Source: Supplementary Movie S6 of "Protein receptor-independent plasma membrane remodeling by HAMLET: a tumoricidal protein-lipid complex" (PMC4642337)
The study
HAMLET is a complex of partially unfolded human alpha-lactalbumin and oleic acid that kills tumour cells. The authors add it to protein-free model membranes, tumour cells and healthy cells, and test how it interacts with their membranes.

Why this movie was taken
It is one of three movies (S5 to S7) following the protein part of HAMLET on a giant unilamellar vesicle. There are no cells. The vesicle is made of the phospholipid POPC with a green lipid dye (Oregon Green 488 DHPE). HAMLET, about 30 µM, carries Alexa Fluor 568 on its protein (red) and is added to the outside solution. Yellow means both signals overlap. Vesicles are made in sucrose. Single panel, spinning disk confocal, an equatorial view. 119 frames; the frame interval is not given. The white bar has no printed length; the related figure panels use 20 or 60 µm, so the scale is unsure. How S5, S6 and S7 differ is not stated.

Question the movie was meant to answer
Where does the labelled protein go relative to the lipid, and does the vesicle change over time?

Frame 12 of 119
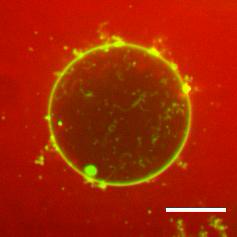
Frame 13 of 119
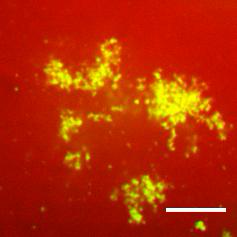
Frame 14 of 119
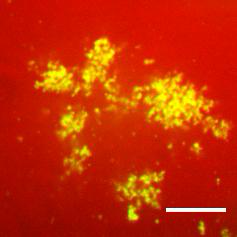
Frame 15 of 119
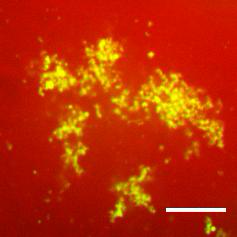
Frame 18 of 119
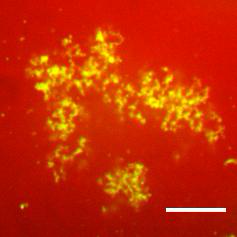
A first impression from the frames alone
A closed bilayer is replaced by granular lipid-protein clusters in one frame interval, without a visible intermediate. Seen: at frame 12 the lipid rim is round and continuous; at frame 13 there is no rim and many clusters of similarly sized granules carry lipid and HAMLET protein. Established: a pure fluid PC bilayer that ruptures usually reseals, or spreads as a smooth patch if it meets glass; turning wholesale into discrete granules is not its normal fate. Inference: the membrane may already have been primed, with protein and oleic acid holding it stretched or cross-linked, so that opening lets it break into granules at once. The cause and speed are unknown because the interval is not given.

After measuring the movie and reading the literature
HAMLET-treated vesicle bursts into lipid clumps
A giant lipid vesicle exposed to HAMLET bursts within one frame step and leaves grainy lipid clumps, which the paper already shows as "Collapse"; in one vesicle of a faster movie a large hole is seen opening first, with lipid piling up at its edge.

Two limits come first. The controls with HLA, oleic acid or oleate (S2-S4) could not be opened, so whether HAMLET causes these bursts is untested here. S6 is a single plane with an unknown frame interval, so its opening is not seen.

The vesicle in S6 really is lost. Its lipid rim is complete in frame 12 and gone in frame 13, replaced by granular clusters, the largest local change in the film. Background and debris carry on, and the lumen, long at about 0.62 of the outside red signal, now matches it.

'No visible intermediate' is wrong for the red channel. In frame 12 outside dye is entering one side of the lumen: 15 of 24 sectors are raised beyond 3 SD, against 0 or 1 in each earlier frame, and there is no sign of blending with frame 13. The vesicle had opened locally.

Three more vesicles burst abruptly, in 2 of 5 other movies. In S1B one disappears within about 0.66 s, leaving a lipid arc that loosens into a granular cloud, while most neighbours stay closed. In S1C a small one becomes a clump, and a large one shows the opening: the missing rim grows from 0 to 174 degrees in five steps of about 0.1 s, bright lipid collects on both edges, and the rest closes as a smaller vesicle. S1A and S7 show gradual tubulation and S5 no burst.

So the pore and its lipid-laden edge are seen in 1 of 4 bursts. Extending that route to S6 is inference, at about 70%. Counting against it, the resolved case resealed instead of ending as granules, and edge brightness rose only briefly before saturating and falling. Lowered edge tension from oleate and protein is untested. Cross-linking has no support. S6 shows about 3% apparent area growth, but with scatter, and neither S1B nor S1C swelled. Protein in the granules cannot be told from bleed-through, and granule size is near the width of isolated spots.

The main event is in the source: Figure 2A(ii) prints this vesicle as 'Collapse', and the text ties leakage to collapse. Figures 1 and 3 show gradual tubulation; Supplementary Figure S1 was unavailable. The nearest opened paper, PMC8188222, describes pore expansion, rim tubes, collapse and partial burst in charged vesicles, while neutral POPC reseals. What is left is one resolved partial burst of nominally neutral POPC with HAMLET, not described in the source passages searched.

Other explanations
1. All-over fragmentation of a stiff or cross-linked shell: about 10%. For: no lipid intermediate in S6. Against: influx is one-sided; the S1C membrane flows and reseals.
2. Osmotic or tension lysis with HAMLET only decorating debris: about 14% as the whole story. For: about 3% apparent area growth in S6. Against: no swelling before the bursts measured in S1B (54.4-54.5 px, frames 270-287) and S1C (93.4-93.5 px, frames 1-14); neutral POPC normally reseals after electric poration. Tension may still be the trigger. Without the controls this cannot be closed.
3. Vesicle moved away or focus jumped: about 3%. For: S5 changes abruptly at frames 5-8, looking like refocus, so such jumps occur in this set. Against: in S6 background and debris are continuous and outside dye starts to enter in frame 12.
4. Granules were mostly surface aggregates present before: about 3%. For: granular clusters are on the rim before rupture and may contribute. Against: green nearly doubles; clusters before and after do not match in angle (Spearman 0.02, 11th of 24 rotations). Granules below the vesicle cannot be excluded from one plane.

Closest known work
PMC8188222, Lira et al. 2021 (opened, passages; nearest): charged POPC:POPG GUVs hit by an electric pulse, or porated by detergent, undergo continuous pore expansion; membrane turns into buds and tubes at the pore rim; they collapse, or partly burst and reseal with tubes at the closure site; neutral POPC reseals. Same: pore growth, lipid structures at the edge, partial and total burst. Differs: nominally neutral POPC (plus a small share of charged dye lipid), trigger a protein-oleate complex, tubes at the edge not resolved here. Left as new: that lipid/trigger combination, seen once.
PMC4642337 (opened): the source; same event in Figure 2A(ii), no mechanism for it found.
PMC2826418, HAMLET on membranes 2010 (opened, passages): leakage of anionic vesicles at neutral pH, none from egg PC at pH 7; slow shape change of egg-PC vesicles over 40 min; no burst in the passages read.
PMC5680231 and PMC4197780: listings only, not opened.

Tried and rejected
Refocus or splice: rejected on background continuity and the frame-12 influx. Frame blending as the cause of that influx: rejected (green correlation -0.085). Rim clusters as main granule source: rejected on angle. Protein enrichment in granules: cannot be shown. Swelling as a general trigger: does not repeat in S1B or S1C. Several early S1B fits and the S1C fits at frames 44 and 50 failed (low inlier fraction) and are not used. Large early changes in S1A (frames 4-5) are the start of tubulation, not a burst. Opening a control movie: refused.

